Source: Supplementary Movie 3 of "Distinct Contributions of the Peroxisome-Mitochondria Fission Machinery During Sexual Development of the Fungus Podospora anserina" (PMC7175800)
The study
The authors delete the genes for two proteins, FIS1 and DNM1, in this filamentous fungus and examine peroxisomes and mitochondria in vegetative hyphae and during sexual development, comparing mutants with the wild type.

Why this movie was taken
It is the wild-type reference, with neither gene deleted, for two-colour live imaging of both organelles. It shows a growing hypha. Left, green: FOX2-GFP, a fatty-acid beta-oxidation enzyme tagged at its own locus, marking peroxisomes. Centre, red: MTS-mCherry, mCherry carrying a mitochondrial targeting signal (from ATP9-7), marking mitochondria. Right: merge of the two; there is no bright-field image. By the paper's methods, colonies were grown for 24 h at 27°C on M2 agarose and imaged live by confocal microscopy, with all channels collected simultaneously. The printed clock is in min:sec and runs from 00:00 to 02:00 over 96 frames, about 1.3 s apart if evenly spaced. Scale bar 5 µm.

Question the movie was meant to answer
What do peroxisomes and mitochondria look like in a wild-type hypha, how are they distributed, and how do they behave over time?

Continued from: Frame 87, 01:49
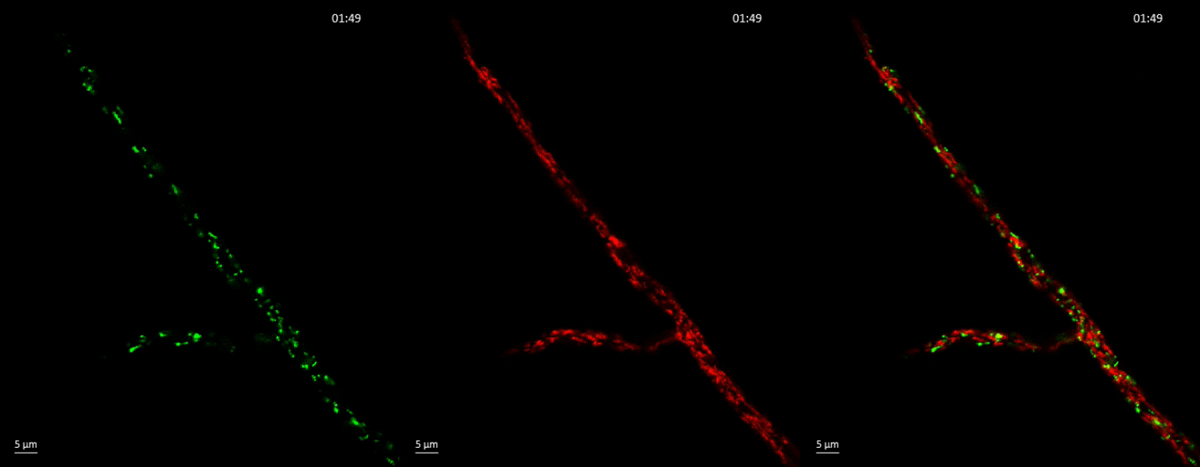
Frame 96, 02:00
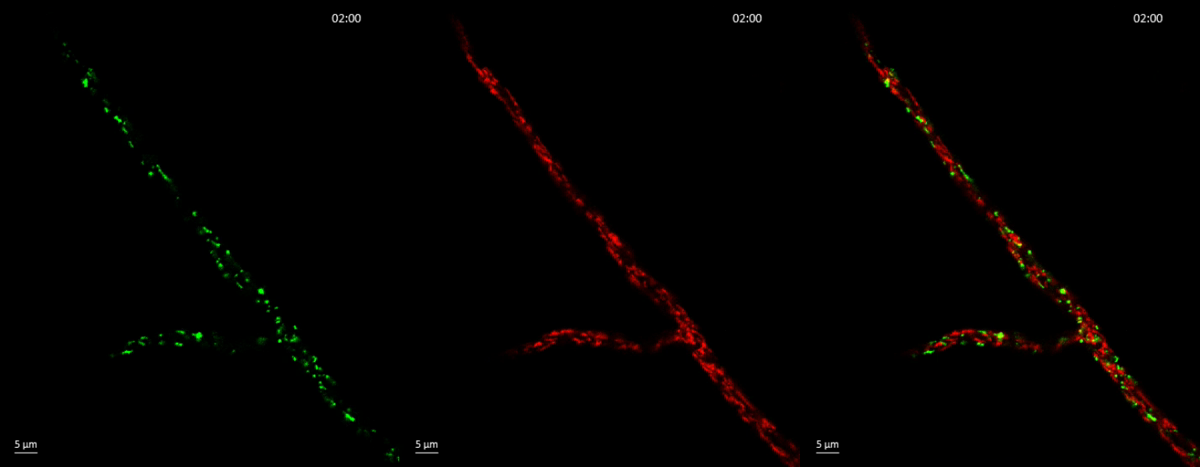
The hypha ends with peroxisomes still on the move over a recognisable mitochondrial layout. In the upper trunk, a file of peroxisomes leaves a defocused group from about 01:51 and moves some 5 µm away from the branch point by 01:59, about 0.7 µm/s, which is how axial rods come to replace dots there. Farther up, an elongated signal about 2.5 µm long separates by 01:53 into two; one stays and the other moves about 3 µm on. This could be division, but two peroxisomes had come together there seconds before, so simple parting explains it equally well.

Both long-lived bright dots hold their places to 02:00. The one that ran along the side branch has now been paused about 26 seconds, which strengthens the case for capture, though the anchor remains unidentified. Around the dim core in mid-trunk, a peroxisome brightens along the side away from the branch at 01:54, then fades as the core becomes less distinct, probably as a confining nucleus or vacuole partly leaves focus.

At the branch's far end, peroxisomes sit about 1.5 µm farther out, but the mitochondria do not advance with them, so this is not tip growth. Over two minutes mitochondria in the upper trunk have crept only about 2 µm, while single peroxisomes can run that far in a second or two. No division was proved here.

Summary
This wild-type hypha moves individual peroxisomes rapidly in both directions through a slowly changing axial network of mitochondria, while many other peroxisomes rest. Rods and dots in the upper trunk make runs of 3–10 µm at about 1–2 µm/s: toward the branch point from about 11 to 17 s, away from it from 31 to 40 s and again at 57–59 s, and out and partly back between 01:34 and 01:40. In the side branch a bright peroxisome runs about 3.5 µm toward the far end just after 01:31 and stays put from 01:34 to 02:00. Another, just above the branch point, can be followed from about 40 s to the end; it rests except for two steps of about 1 µm away from the branch point, near 01:21 and 01:30. Mitochondria do not follow these movements, and neighbours move in opposite directions, so bulk flow is an unlikely cause; motors on microtubules are the probable one. Mitochondria are steadier but not fixed: those in the upper trunk creep about 2 µm in two minutes, and one mass below the junction slides about 3 µm toward the branch point before 00:49. Both organelles dim together in parts of the hypha from about 58 s, a focus change. FIS1 and DNM1 probably help maintain these shapes, but no division of either organelle was proved.

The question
The movie answers clearly for shape and distribution, and well for the movement of isolated peroxisomes. Peroxisomes are mostly small dots with some rods up to about 4 µm, scattered through trunk and branch with local crowds; mitochondria are short threads and tubules aligned along the axis and almost continuous. The frames at 00:00, 00:31 and 02:00 show this, and the merge shows frequent apposition but mostly separate signals. Comparing 00:31 with 00:41, 00:57 with 01:01, and 01:31 with 01:39 shows directed runs over mitochondria that stay behind. In the same species at 37°C, peroxisomes run 6.7 µm on average at 2.9 µm/s in both directions (PMC12427119), so at 1.3 s per frame the fastest runs may be missed here. Crowding and focus leave true contacts, fission and fusion open, and one hypha cannot show variation among hyphae.

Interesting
1. Peroxisomes run, stop and reverse. One rod runs 4 µm toward the branch point and partly back between 01:34 and 01:40, and the side-branch peroxisome stops beside a resting one for about 26 seconds. I am confident of the movements, less of capture. In Ustilago, peroxisomes ride early endosomes and stop when they fall off (PMC5176036); faster imaging with labelled endosomes and microtubules, plus microtubule depolymerisation, would test this here.

2. Twice an elongated peroxisome signal separates and one part travels on, near 00:58 and 01:53. These are candidates for division, but in the second case two peroxisomes had come together just before, so parting of neighbours is as likely; confidence in division is low. A peroxisomal membrane marker with labelled DNM1 would decide, and the same count in the deletions would show whether such separations need it.

3. Both organelles surround a dim core in mid-trunk, clearest around 01:48, suggesting a nucleus or vacuole confines them to the periphery. Exclusion is moderately likely; its cause is a guess. Nuclear and vacuolar markers would identify it, and show whether peroxisome crowds form where the passage narrows.

